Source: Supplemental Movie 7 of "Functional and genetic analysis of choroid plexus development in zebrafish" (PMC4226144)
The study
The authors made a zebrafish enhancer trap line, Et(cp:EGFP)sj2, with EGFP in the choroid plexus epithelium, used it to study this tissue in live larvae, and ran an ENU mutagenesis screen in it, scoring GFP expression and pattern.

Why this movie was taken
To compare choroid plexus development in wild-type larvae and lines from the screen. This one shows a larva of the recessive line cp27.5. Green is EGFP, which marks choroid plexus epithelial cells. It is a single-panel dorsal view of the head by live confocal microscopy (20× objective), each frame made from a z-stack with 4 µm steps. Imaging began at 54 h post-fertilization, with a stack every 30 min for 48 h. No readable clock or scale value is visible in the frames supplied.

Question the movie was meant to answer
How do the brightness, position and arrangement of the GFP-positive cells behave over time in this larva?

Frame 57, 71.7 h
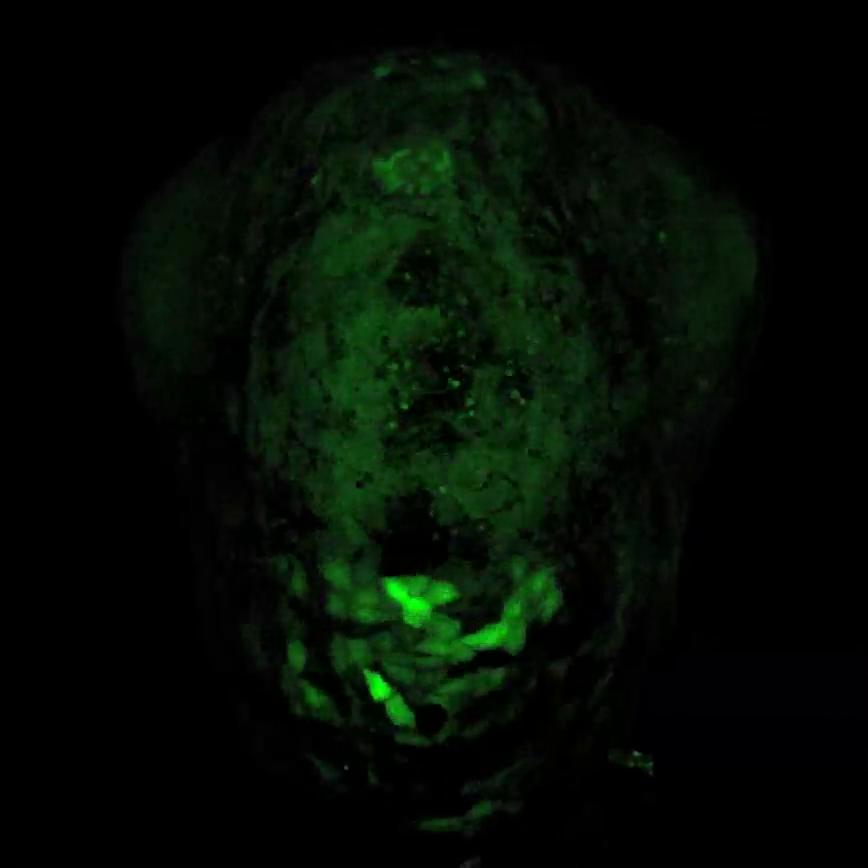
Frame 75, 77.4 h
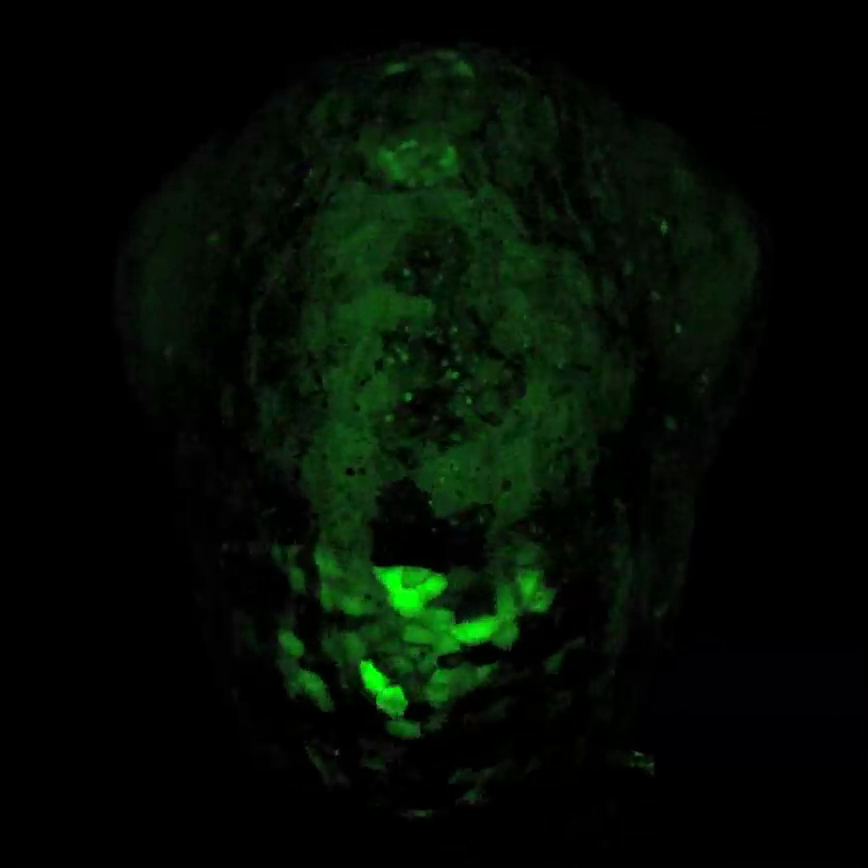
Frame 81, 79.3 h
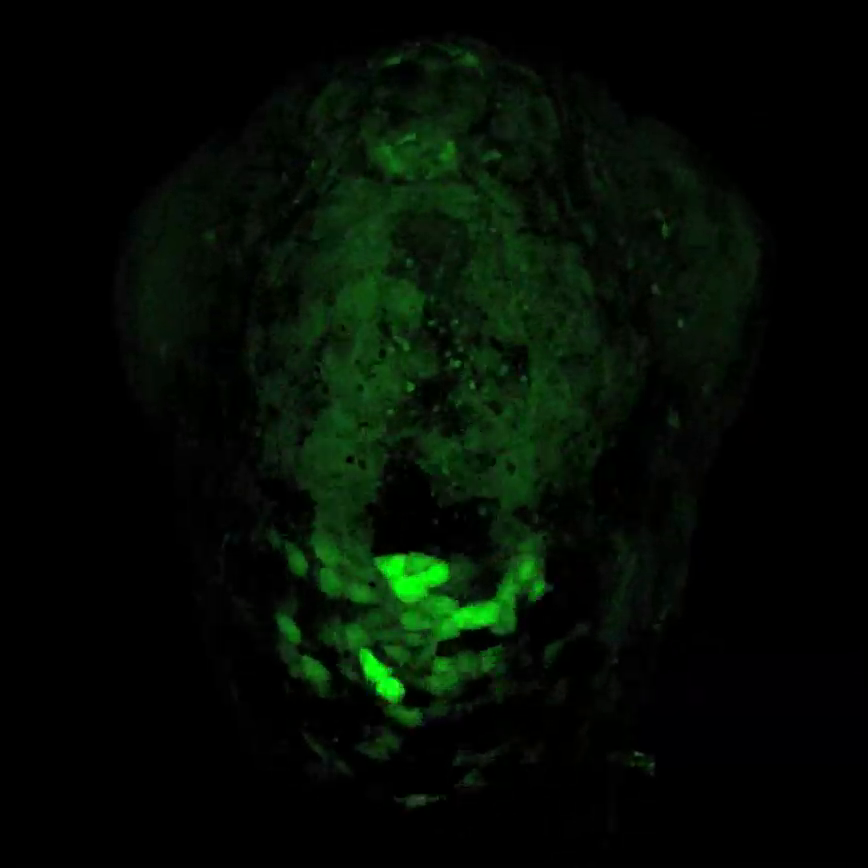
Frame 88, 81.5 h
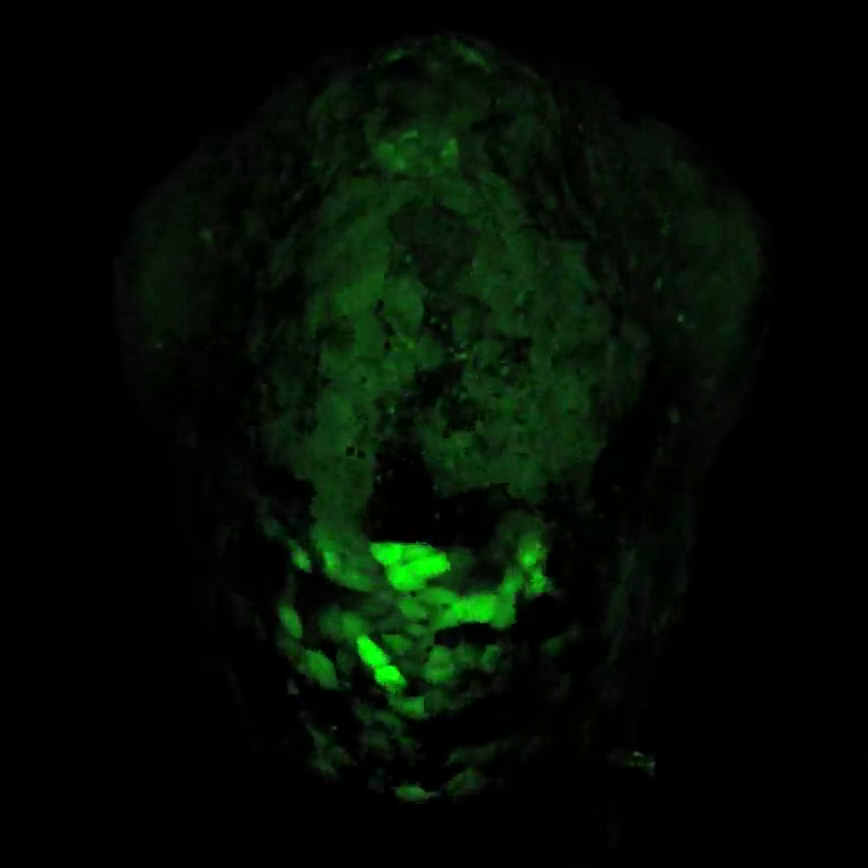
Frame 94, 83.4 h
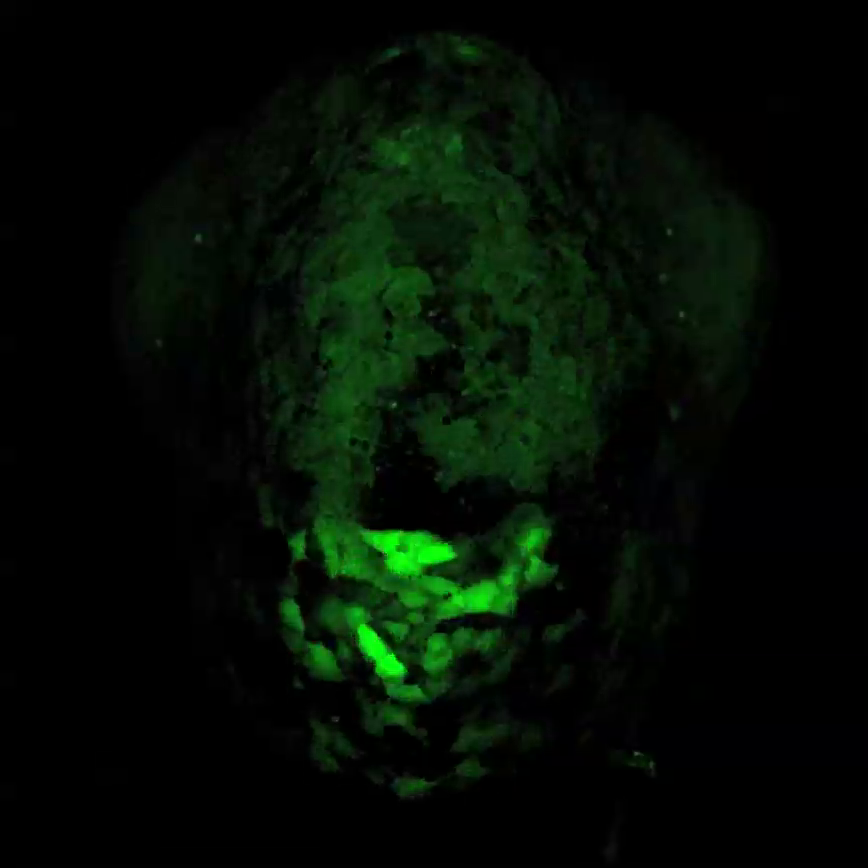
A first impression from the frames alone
No bright diencephalic plexus appears although hindbrain reporter is strong. Seen: the forebrain patch keeps its pineal-like position and no bright spot appears ahead of it at any time. According to the notes, both wild-type larvae have one by about 72 h. Inference: cp27.5 may affect the two plexuses differently, through failed specification or reporter activation in the forebrain alongside poor assembly in the hindbrain. A plexus outside the z-range or under pigment could also be missed.

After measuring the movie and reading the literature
Mutant fish lacks a bright forebrain choroid plexus
In the one filmed larva of this mutant zebrafish line the fluorescent hindbrain choroid plexus brightens strongly but no bright forebrain plexus appears by about 100 hours, a defect the same project later published for this line, whose mutation lies in the splicing gene sart1.

First, what could not be tested: there are no raw z-slices, second plexus marker, cell-death label or second cp27.5 movie. The result is one larva (1 of 1), and its cause is untested.

The choroid plexus makes cerebrospinal fluid. In this zebrafish line two patches should glow: one over the hindbrain and one in the forebrain just ahead of the pineal. The first reader saw the hindbrain patch but no forebrain patch in a cp27.5 mutant.

The pixels largely agree. In Video7 the signal ahead of the pineal-like patch stays at about half to two thirds of that patch through frame 140, and falls from 0.48 to 0.19 of the hindbrain level as the hindbrain brightens towards saturation. A bright forebrain plexus is found in 2 of 2 wild-type movies and in mutant cp151.2, so weak display is not the reason.

Some measurements go against a flat 'never'. A faint midline patch is visible at the tip of the head from about frame 140, reaches 0.87 of the faded pineal and is cut by the frame edge. That ratio is within the range of the cp9.6 strip while it was emerging, although dimmer in absolute terms. My area test barely registers the cp9.6 strip, so it excludes a wild-type-like plexus, not a weak one. The pineal-like patch also moves and fades. These projections pick the sharpest plane, and skin increasingly dominates here.

The defect is not unique: cp140.2 has no bright forebrain spot and cp9.6 gains a weak strip late, so 2 of 3 other mutants filmed are affected.

The source text, where read, does not mention a missing forebrain plexus in cp27.5, but Fig 7Q,R shows none visible at 4 dpf, and Table 2 records cell death localised to the forebrain from 2 dpf. The decisive paper is a follow-up, PMC7690441. It maps cp27.5 to a splice-site mutation in sart1, rescues it, reports activated Caspase 3 in the dorsal midline, and states that at 3 dpf the dCP is absent and the hindbrain plexus consists of scattered cells. Another legend there marks a dCP in a 4 dpf mutant, so strong reduction or delay fits better than permanent absence.

The best reading is a real but already published phenotype. Seen: low forebrain signal in one larva. Inferred: a link to a general splicing-related brain defect; the source authors argue cell death alone is not enough. Failed fate or reporter activation remains untested. The movie adds only a time course and a possible faint late patch. Interest is low.

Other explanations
1. Missed by imaging (about 15% as the whole cause; probably a contributor). For: Methods describe enhanced-depth-of-focus projections; skin-like cells increasingly dominate Video7 and the pineal patch fades; the plexus can lie beneath the pineal (Fig 1C); the tip leaves the frame late. Against: Video6 also shows skin-like cells yet a bright plexus; the pineal-like patch stays visible; the follow-up's separate whole-mount stain is also described as lacking the plexus at 3 dpf. Needed test not possible: raw z-slices.
2. Delay (about 30%, overlaps the best explanation). For: tip patch after about frame 140; cp9.6 gains a strip late; a dCP is marked at 4 dpf in the follow-up. Against: the hindbrain reporter brightens strongly; the follow-up authors argue against simple delay on marker grounds.
3. Forebrain-specific failure of fate or reporter activation (about 10-15%). For: strong hindbrain reporter. Against: widespread brain and eye defects; a dCP is marked at 4 dpf. Untested: no second marker.
4. Loss of circulation (about 5%). First seen at 3 dpf in cp27.5; troponin morphants had no such plexus defects.
5. Low gain or display scaling (under 5%): hindbrain in the same frames nears saturation.

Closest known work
Nearest: PMC7690441 (opened, read in passages; its figures not seen, only legends). Same line and reporter. sart1 splice-site mutation, mRNA rescue, dCP stated absent at 3 dpf with sporadic mCP cells; Fig 6B legend marks a dCP in a 4 dpf mutant. Same finding; it uses fixed or single-time-point images. Left as new: only the time course in one larva and a possible faint late patch.
PMC4226144 (source, opened): Fig 7Q,R shows it without comment.
PMC2525818 (opened, passages): mib and smu mutants alter the fourth-ventricle plexus; passages read do not assess the forebrain one.
PMC2528000 (opened, passages): Et(Mn16) marks dCP and mCP; Notch-pathway knockdown expands the mCP; no dCP loss in passages read.
PMC5770639 (opened, passages): other circumventricular-organ reporter domains in signalling mutants; a different structure.

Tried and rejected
Low gain as sole cause (rejected: hindbrain near saturation). Frame repeats (none in Video7). Specificity to cp27.5 (rejected: 2 of 3 other mutants are weak or missing). Circulation loss (argued against by troponin morphants). Measurement limits: anterior/pineal is unreliable where the pineal box includes the plexus (late Video2, late Video6) and in Video1 before about frame 128; Video1 anterior/hindbrain is inflated by high background before about frame 128; the half-hindbrain area test misses a weak strip such as that in cp9.6.

